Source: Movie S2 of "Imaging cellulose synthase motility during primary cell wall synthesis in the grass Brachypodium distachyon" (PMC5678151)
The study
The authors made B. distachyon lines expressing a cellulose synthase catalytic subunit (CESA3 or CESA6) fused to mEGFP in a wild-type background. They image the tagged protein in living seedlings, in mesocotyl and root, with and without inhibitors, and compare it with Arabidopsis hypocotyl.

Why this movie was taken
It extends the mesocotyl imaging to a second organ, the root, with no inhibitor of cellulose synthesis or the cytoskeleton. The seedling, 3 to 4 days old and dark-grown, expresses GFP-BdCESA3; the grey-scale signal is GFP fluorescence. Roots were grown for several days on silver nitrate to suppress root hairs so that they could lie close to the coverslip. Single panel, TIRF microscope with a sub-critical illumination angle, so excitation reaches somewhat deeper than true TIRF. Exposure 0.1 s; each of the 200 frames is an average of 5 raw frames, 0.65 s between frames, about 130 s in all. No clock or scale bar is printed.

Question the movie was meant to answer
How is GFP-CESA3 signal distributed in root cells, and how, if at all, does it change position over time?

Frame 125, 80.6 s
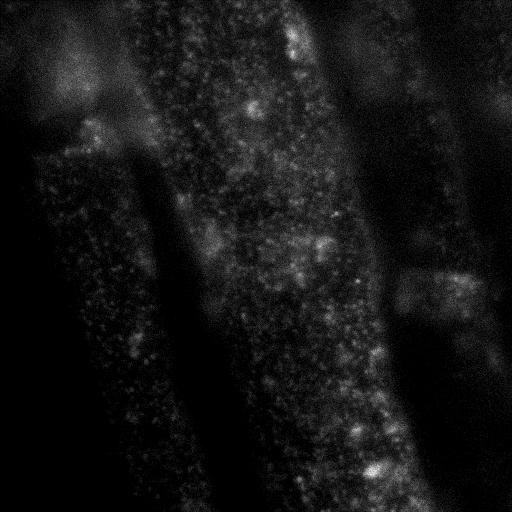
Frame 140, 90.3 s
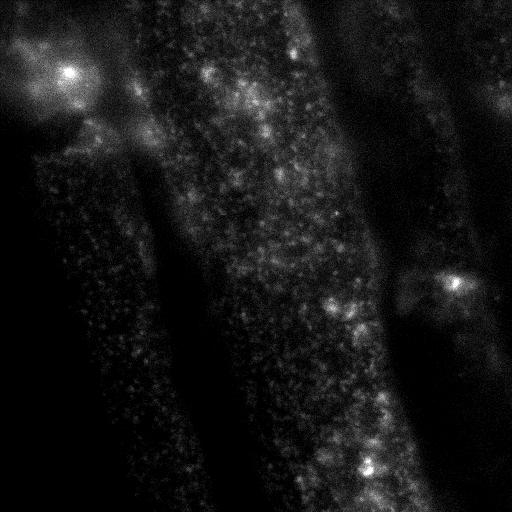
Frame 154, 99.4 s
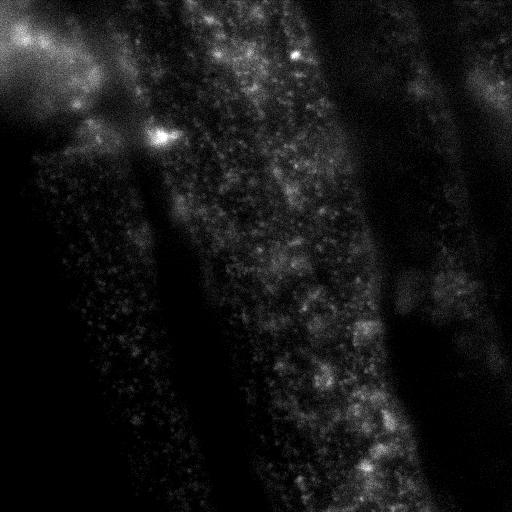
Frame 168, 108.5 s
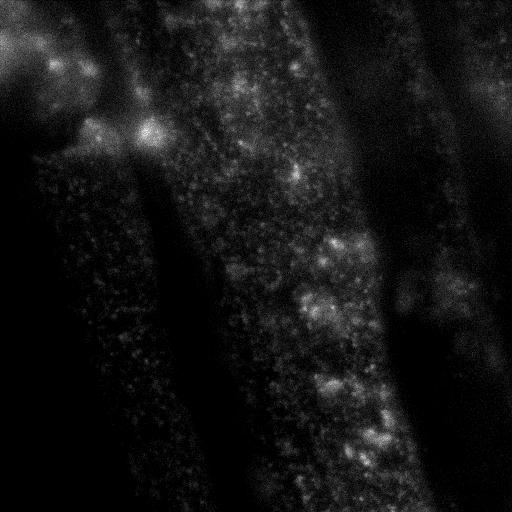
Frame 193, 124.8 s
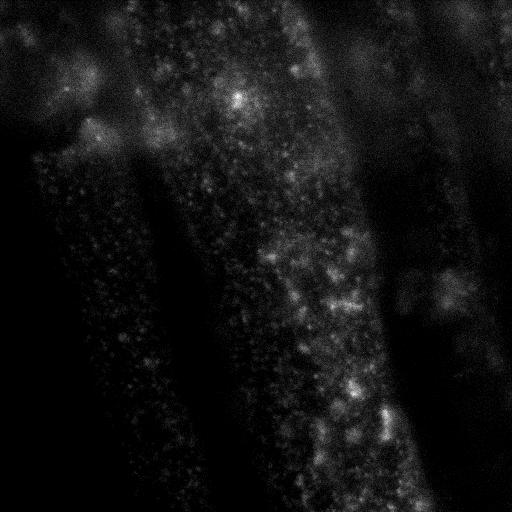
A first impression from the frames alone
Sharp, stationary puncta that appear abruptly: candidate membrane deliveries or docked CESA vesicles. Seen: a few puncta are smaller and crisper than the Golgi-like bodies but brighter than the gliding field. One toward the right side is not evident at 77.3 s, is present at 80.6 s and holds its place to at least 95.5 s. A second, mid-cell, stays put from about 95.5 to 106.6 s. Two more hold from about 103.3 s to about 125 s, and one of these may still be present at 129.3 s (Note 17 recorded one). Known: in Arabidopsis, delivered complexes or small CESA compartments pause at a fixed site before steady gliding. Inference: these could be tethered vesicles or newly inserted complexes, a third mobility class besides gliders and organelles. Over 15-25 s ordinary gliding is near the optical limit, so the abrupt onset is better evidence than the stillness. None has been seen to change from pausing to gliding. The notes found no evidence of delivery, which makes these the best places to look.

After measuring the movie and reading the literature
One bright cellulose synthase spot arrives and stays
In one living grass root cell, one of eight bright cellulose-synthase spots checked appeared within 0.65 s, stayed in place for the remaining 52 s of the movie and faded, as a docking delivery vesicle might, though delivery itself was not seen.

The tests that would prove delivery are missing. I looked for a reproducible change from pause to glide and found none; no tethering or fusion marker is present; and counts of arrivals against departures do not favour net delivery. What follows concerns one spot in one root cell.

In Arabidopsis, an arriving cellulose synthase compartment stands still for about 80 s before gliding. The first reader suspected such arrivals here. Of eight candidates I checked, one is both abrupt on a clear background and stationary.

Spot A has no contrast above background through frame 120 and is fully present at frame 121, within 0.65 s. Local haze was low, and it is not a camera defect or drift. Over 52 s it moves about half a pixel, in the slowest 2.6% of 496 tracked puncta. At about 67 nm per pixel, which I inferred from landmarks shared by Movie S1 and Figure 2a, that is about 35 nm/min against a median of about 220. Over 23-s windows the difference is lost in noise, as the reader warned.

A starts about five times brighter than the local median punctum, and brighter than 95% of puncta in the unbleached first frames. It ends within the ordinary range but still twice the median. Dispersal, bleaching or departure of part of the signal could each do this.

The other candidates fall short. B, C and G stay nearly fixed but rise over 4-6 frames; D was already visible and glides; I steps on a noisy existing signal; F appears in two frames beside a blurred body and then drifts; E resembles an organelle that parks and leaves.

In images, abrupt compact arrivals recur in two of five other movies: about three of six selected events in untreated mesocotyl and three of six with latrunculin. Only one of nine tracked there is unusually still. The oryzalin events move like organelles, and two step-offs in this movie are larger than A's step-on.

Docking of a small CESA compartment remains the likeliest account of A (about 55%); a parked organelle is the main rival. Insertion and a third mobility class are not shown. The paper mentions stationary particles and vesicles near the membrane; in its text and captions I found no analysis of arrivals. Figure 5, with root speeds, I know only from its caption. This is a probable grass case of behaviour well described in Arabidopsis.

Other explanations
1. Small organelle or TGN fragment parked under the membrane, never fusing, about 0.25. For: E arrives, parks and leaves intact; A is brighter than most puncta; step-offs are common. Against: A is narrower than the population and fades in place. It shades into the preferred reading, as a docked SmaCC is also a compartment.
2. Fluorescent debris landing on the outer surface or coverslip, about 0.1. For: sudden, immobile, fading. Against: none noticed outside cells among the strongest events, but no separate outside-cell count was run.
3. Blinking on, or haze clearing, about 0.05. Against for A: flat background, contrast above 95% of frame-1 puncta. Haze remains likely for B and G.
4. Ordinary slow glider, about 0.04 for A. Its 23-s speeds (2.3, 1.9, 0.9 px/min) overlap gliders. Fits D, and F after arrival.
5. Hot pixel, drift, focus jump or splice, below 0.02. Against: checks.

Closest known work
Nearest: PMC8745698 (passages opened), Arabidopsis hypocotyl YFP-CESA6. Compartments appear near the membrane, move erratically, stay static (mean 81 +/- 31 s), then glide; about 10% pause without later steady motion. Same: appearance, fixed site, tens of seconds. Different: here grass root, GFP-CESA3, no glide, no marker. Left as new: one candidate arrival in grass root plus about six in two mesocotyl movies, without proof of delivery.
PMC10656550 (passages opened): Arabidopsis SmaCCs/MASCs derive from Golgi; one splits and releases a slow glider. Resembles F beside a blurred body; no tail or microtubule visible here.
PMC5678151 (source, opened): stationary particles and nearby vesicles noted, arrivals not analysed.
PMC5768717 (moss CESA, search result only): not opened. Crowell 2009, Zhu 2018 and Zhang 2019: seen as references only.

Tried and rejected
Excess of arrivals over departures: not supported. S2 above 24: 12 on, 5 off, but the two largest steps are offs; S1 above 24: 95 on, 122 off; S6: 202 on, 205 off; S4: 58 on, 66 off; S5: 34 on, 20 off, but 114 on, 190 off above 12; S3: 48 on, 130 off. Pause-to-glide: first/second-half speeds of arrivals in other movies change in both directions (S6 116,179: 0.37 to 2.74 px/min; S6 422,169: 2.80 to 1.70), within localisation noise. Third mobility class: not supported; 1 of 9 arrivals in S1/S6 is below the residents' 5th percentile, over windows that differ. Resident bleaching as full cause of A's brightness: rejected. Two scripts gave no output, replaced by checks.

